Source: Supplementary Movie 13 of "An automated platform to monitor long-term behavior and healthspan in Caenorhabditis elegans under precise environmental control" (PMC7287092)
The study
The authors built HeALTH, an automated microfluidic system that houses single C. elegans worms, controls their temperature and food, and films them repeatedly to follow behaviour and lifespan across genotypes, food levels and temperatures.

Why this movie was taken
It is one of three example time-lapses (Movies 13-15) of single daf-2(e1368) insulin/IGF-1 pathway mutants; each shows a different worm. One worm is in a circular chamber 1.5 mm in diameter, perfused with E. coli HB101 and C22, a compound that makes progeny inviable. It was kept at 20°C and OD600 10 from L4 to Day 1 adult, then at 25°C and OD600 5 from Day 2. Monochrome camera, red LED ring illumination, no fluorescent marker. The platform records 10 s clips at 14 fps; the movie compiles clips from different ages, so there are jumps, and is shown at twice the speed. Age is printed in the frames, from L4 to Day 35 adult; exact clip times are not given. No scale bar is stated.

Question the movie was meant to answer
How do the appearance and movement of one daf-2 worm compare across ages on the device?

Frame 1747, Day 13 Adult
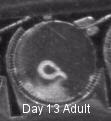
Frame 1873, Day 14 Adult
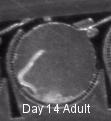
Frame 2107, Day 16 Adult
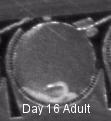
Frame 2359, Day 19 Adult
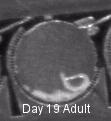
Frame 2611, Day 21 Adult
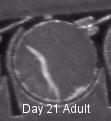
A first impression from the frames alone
Still within clips but strongly reposed between them: activity may collapse into rare bouts. Seen: the worm is almost motionless in most clips of about 9 s, yet its shape differs radically from day to day: closed loop (Day 13), bent rod (14), spiral (15), hook (16), J (17), arch (18), crossed loop (19), alternating bends (20), S across the chamber (21), C (22). Flow could move a limp body, but is unlikely to wind it into a spiral of more than one turn and then unwind it. Inference: motor output may survive as infrequent bouts rather than as weak continuous movement, so short clips would score this worm as inactive too early.

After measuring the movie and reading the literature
Old mutant worm moves mostly between filmed clips
From Day 13 to Day 24 one long-lived mutant worm shows no detectable movement in 9 of 12 short clips yet lies in a new shape on each day shown, while three presumably dead worms on the same device keep one shape, so it probably still moves off camera, as the authors' own description of sporadic late activity would predict.

The first reader noticed that this ageing daf-2 worm looks frozen in each clip but holds a different shape every day. What could not be tested comes first: there is no limp killed worm under flow, no continuous film and no stimulus, so active movement is inferred, and its cause, rate and bout length are unknown.

The observation holds, with a correction. From Day 13 to Day 24, 9 of 12 clips show no change above threshold over about nine seconds, one shows slight movement at one end, and Days 17 and 18 show clear movement. The same measure detects movement in 12 of 13 earlier clips. Pose differs on all 12 days, by eye, although Days 24-25 differ only modestly (overlap 0.56).

Does the worm move itself, or is it moved? The device sends a five-second flow pulse every hour, about 18 times the resting rate. Presumably dead worms in other movies are a partial control: daf-2 Movie 15 and N2 Movies 1 and 2 keep their pose in 17 of 17 successive intervals, overlap 0.82-1.00. Two measurements weaken this. Those bodies are straight and may be braced against the walls. And before locking, Movie 15 (Days 41-45) and N2 Movie 2 (Days 17-21) shift modestly with little or no movement in any clip. I put intermittent activity at about 80% and passive displacement as the main cause at about 15%.

Stronger wording fails. Two moving clips of twelve allows a true fraction of 2-48%, so 'rare' is not shown. Siblings move in 7 of 13 and 9 of 13 clips at similar ages, so this is no general daf-2 collapse. N2 and daf-16 also alternate still and moving clips. Premature scoring is not supported for death: the rule needs two days without movement, with steady and post-pulse clips every 12 hours, and automated and manual daf-2 lifespans agree. Bias in the high-activity endpoint is untested.

The source paper already describes 'sporadic low activity' until death, and plots speckled daf-2 heat maps under both flow conditions and a low plateau. Quiescent bouts in microfluidic chambers (PMC6834590) and near-zero spontaneous but lasting evoked movement in daf-2 (PMC5484621) are published. What is left is modest: pose change between clips can reveal movement that short clips miss. Continuous filming across a pulse, beside a limp killed worm, would settle it.

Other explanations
1) Passive displacement of a living, limp worm by constant or pulsed flow: about 15% as main cause. For: hourly pulses, biofilm rearranged between days, modest shifts of worms still in every clip (Movie 15 Days 41-45, Movie 2 Days 17-21). Against: 17 of 17 terminal intervals without displacement, in clear (N2) and fouled (Movie 15) chambers; it would have to coil and uncoil a body. Not excluded, because terminal bodies are straight and possibly braced.
2) Slow movement below detection: about 5% alone, likely a contributor. For: steady slow movement on Day 18, slight movement on Days 20, 27-30 and 34. Against: 9 of 12 clips at zero.
3) Frozen or repeated frames: unlikely; noise of about 2 grey levels continues in still clips.
4) Clip choice by the authors: cannot be excluded. About one clip per day is shown and its timing relative to a pulse is not given.
5) Why the worm is still (sleep-like quiescence or motor decline): undecided. Bent still poses resemble the higher curvature of chip sleep, but arousal was not tested and many still poses in siblings and N2 are straight.

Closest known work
Nearest: PMC7287092 (source, opened): same animals; states and plots sporadic low activity until death. What is left: pose change as a sign of movement missed by short clips, with terminal worms as the comparison, in 1 worm plus 5 others.
PMC6834590 (opened): adults in microfluidic chambers alternate spontaneously between activity and quiescent bouts averaging 1.3-2.4 min; higher curvature in quiescence; reversible. Differs: 4 h recordings, not ageing daf-2 in long perfusion with food.
PMC5484621 (opened): daf-2(e1370) spontaneous activity near zero within 10 days while low stimulated activity lasts for life; spontaneous movement called a non-ideal health measure. Differs: allele, agar wells, 30 min epochs, blue light.
PMC4656132 (opened): daf-2(e1370) movement ability is better shown by maximum velocity off food. Same caution, different assay.
PMC7939084 (not opened; abstract): fluid flow affects long-term adult sleep in microfluidics. Gaglia and Kenyon 2009 on daf-2 quiescence is cited in PMC5484621; not found by search.

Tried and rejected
Day-to-day mask overlap for Days 15-16 of Movie 13 (biofilm) and for clips with partial masks: images used instead. Terminal-pose test in daf-16 Movie 10: the body looks fixed by eye on Days 14-16 but overlaps were 0.54 and 0.00 because masks failed in a bright chamber, so it is not counted either way. Low-threshold traces as proof of movement: small counts can follow lighting or biofilm. daf-2 specificity: rejected, N2 and daf-16 show it. 'Rare' and 'collapse': not supported by the counts.

